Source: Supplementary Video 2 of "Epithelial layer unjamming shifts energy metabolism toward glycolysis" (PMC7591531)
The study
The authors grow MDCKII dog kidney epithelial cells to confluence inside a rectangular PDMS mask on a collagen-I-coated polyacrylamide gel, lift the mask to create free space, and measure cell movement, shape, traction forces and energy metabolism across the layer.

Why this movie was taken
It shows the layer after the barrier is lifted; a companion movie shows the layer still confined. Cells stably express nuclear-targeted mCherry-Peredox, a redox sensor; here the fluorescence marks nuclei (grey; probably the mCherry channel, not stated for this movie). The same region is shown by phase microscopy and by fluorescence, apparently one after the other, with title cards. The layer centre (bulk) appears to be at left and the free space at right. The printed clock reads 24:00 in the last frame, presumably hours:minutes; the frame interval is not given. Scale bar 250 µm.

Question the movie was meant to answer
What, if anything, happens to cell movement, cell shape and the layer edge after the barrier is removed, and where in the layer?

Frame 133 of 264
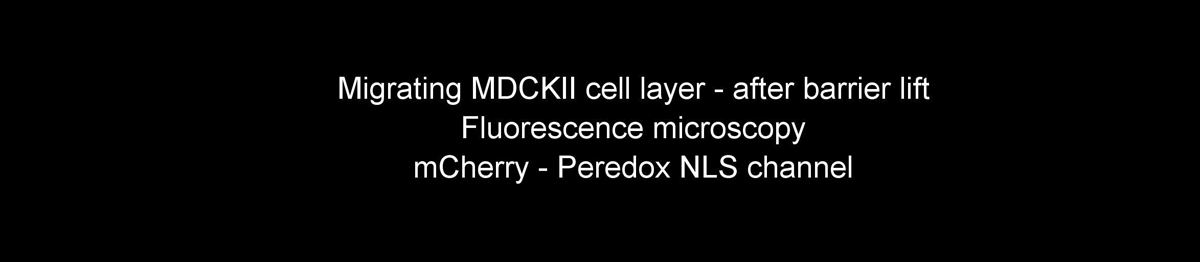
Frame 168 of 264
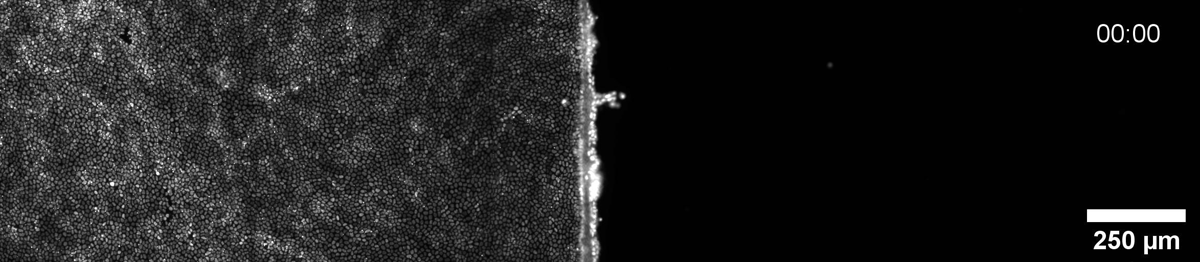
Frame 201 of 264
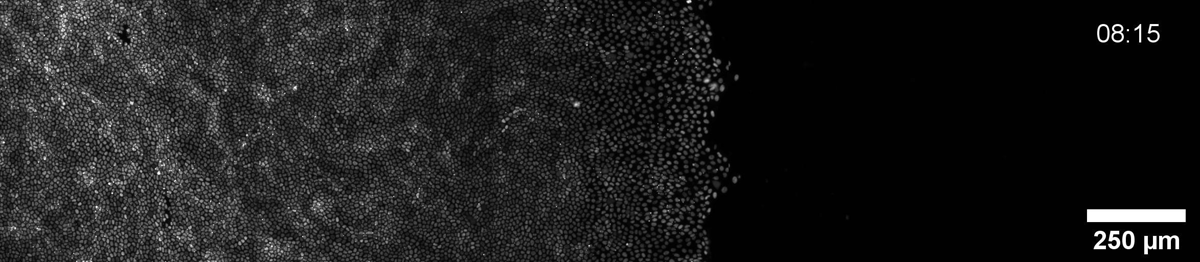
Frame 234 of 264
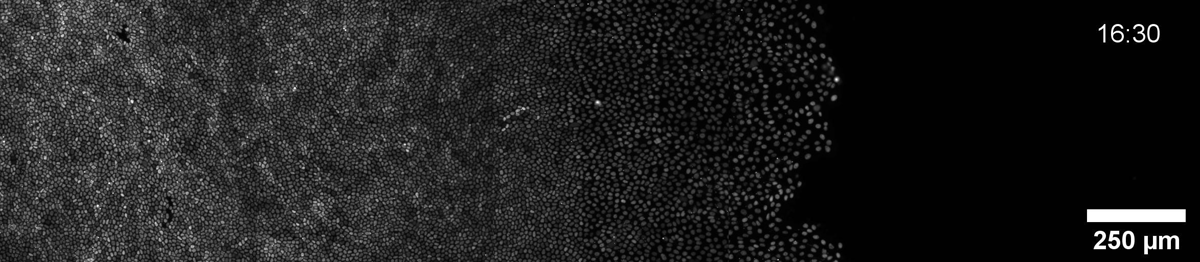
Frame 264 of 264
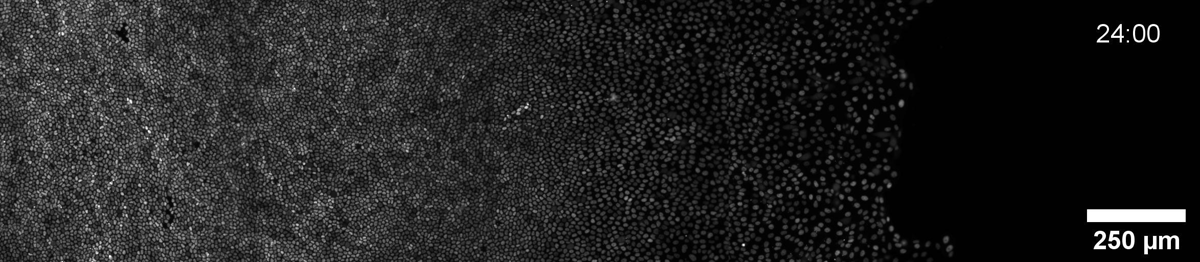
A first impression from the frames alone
Followers slow down again although they are less crowded than at the start. Tissue just outside the original margin slows from about 12 to 3 µm/h by 24 h (notes). Its nuclei are still larger and more widely spaced than those in the bulk, and phase shows cells behind the front becoming more polygonal. Tissue that had been moving therefore becomes nearly still at lower density, which density-driven jamming alone does not predict. Inference: shape relaxation, maturing junctions and adhesions, or loss of pull as the front moves away could make these cells solid-like again.

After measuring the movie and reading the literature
Follower cells lose outward drift, keep jostling neighbours
In one 24-hour film of a spreading kidney-cell sheet, 475 of 507 followed cells behind the edge lost outward speed although most were becoming less crowded, and 505 of the 507 still moved more against their neighbours than almost all cells of the resting sheet.

Untested first: this is one layer, with no marker of traction, polarity or junctions, no replicate and no unimaged control. The cause is open.

When a crowded kidney-cell sheet is given space, its margin thins and recruits cells behind it. The first reader saw tissue just outside the old margin slow again while less crowded than at the start, and suggested it might turn solid-like.

The slowing is real. At one place outside the margin, outward speed falls from 13 to 2 µm/h, and phase images agree. Among 507 nuclei followed in both an early and a late window, 475 lost outward displacement (median 21.2 to 7.7 µm per 2 h), 350 by more than half. Density fell around 465, and 437 of those slowed. With density and distance to the front both held, speed still drops from 15.9 to 6.3 µm/h. The zone just behind the front slows less until the last hours. Density alone therefore does not set follower speed here. Cells nearest the old margin slowed little (120 of 187).

A return to a solid is not seen. In the same 507 cells, motion relative to neighbours is unchanged on average (4.59 to 4.41 µm per 2 h), and 505 stay above the 95th percentile of the resting bulk. Nuclear-tessellation shape is nearly flat. Evidence against my reading: at fixed density, this motion falls 28-37% by 21-24 h, while drift falls 80-85%, and neighbours are kept slightly longer. Fluidity is reduced, not lost; slow re-jamming after 24 h remains possible.

I infer loss of directed drive. General decline of a long-imaged layer is the main rival: it advanced 0.75 mm against 1.3 mm in the text, which says edge speeds keep rising, and jostling in the bulk also fell slightly. Yet separate layers imaged about two hours also show, by eye, slower followers at 24 h than at 4 h (Fig. 2a, 2d). In Fig. 3b and 4d the zone past the margin moves back toward the confined lifetime and lower membrane potential, though redox does not revert. These are suggestive only. The paper plots this; I found no comment on follower slowing.

Nearest known: released MDCK clusters rise, plateau and slow (PMC4831833). What remains new is same-cell slowing at falling density with rearrangement largely kept. The density-only rule (PMC5990758) was found without division, so it is not directly contradicted. A layer left unimaged until 20 h, with traction and junction markers, would decide.

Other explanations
(1) Re-jamming, 'solid-like again': for, at matched density non-affine motion falls 28-37% by 21-24 h and retention reaches 0.96 in the densest bin; against, same-cell ratio 0.97, 505 of 507 above bulk 95th percentile, shape flat. Complete arrest by 24 h is not seen; a slow approach to it is open, about 15%. (2) The front moves away: contributes (340 -> 578 µm in one group), but speed falls 2.5-fold at fixed distance and density; not sufficient. (3) Local recrowding: rejected, density fell in 465 of 507. (4) Global decline from repeated imaging, medium exhaustion or ageing of the culture: for, the front slows late and advanced ~0.75 mm against 1.3 mm in the text, and bulk jostling also fell slightly (same-cell ratio 0.85, 560 of 838); against, briefly imaged layers in Fig. 2 also show slower followers at 24 h, by eye. Cannot be excluded, about 25%. (5) Drift, focus or tracking artefact: unlikely; scratch and debris stay put within measurement scatter, bulk reads zero, phase agrees; non-affine motion exceeds its 15-min value (1.27/1.02 µm). (6) Slow phase of a long backward velocity wave: about 5%, not testable in 24 h.

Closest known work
Nearest: PMC4831833 (opened, passages): MDCK and MCF7 clusters released from stencils rise, plateau, then slow (MDCK 4.3 -> 10.9 at 8 h -> 6.0 µm/h at 16 h). Same: deceleration after release. Differs: cells at the boundary sides; no follower density or neighbour-relative motion in the passages read. Left as new: same-cell slowing at falling density with rearrangement largely kept. PMC5990758 (opened): in MDCK without division, bulk velocity depends only on density, not distance or history; proliferating layers slow as density rises. Here speed at fixed density falls with time, but division is not blocked, so it is no direct contradiction. PMC7498264 (opened): memory of initial size; speed falls with density. PMC13290391 (opened): HB-EGF slows the spatial decay of active traction into the bulk; a candidate mechanism. PMC13494834 (opened): passages only; nothing found on follower drift. Ageing of monolayers independent of density (Garcia et al. 2015) is a lead from memory, cited in PMC7498264 but not openable.

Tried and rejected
Recrowding; mixing different cells; stage drift, focus and channel artefact; distance to the front alone; complete re-solidification by 24 h. My earlier wording that rearrangement 'barely changes' is narrowed: true for same cells, not at matched density in the last 3 h. The confined movie is a weak control: its frame drifts vertically early (-3.8 µm/h) and later reads 1.5-1.8 µm/h, so the same movie's bulk is used. Limits: one layer; 507 neighbouring cells are not independent replicates, so the bootstrap intervals are too narrow; nuclei only; well-followed tracks favour slower or brighter cells, though PIV does not depend on tracks; affine removal leaves some curvature of the flow, larger when drift is fast, which could inflate early non-affine values.

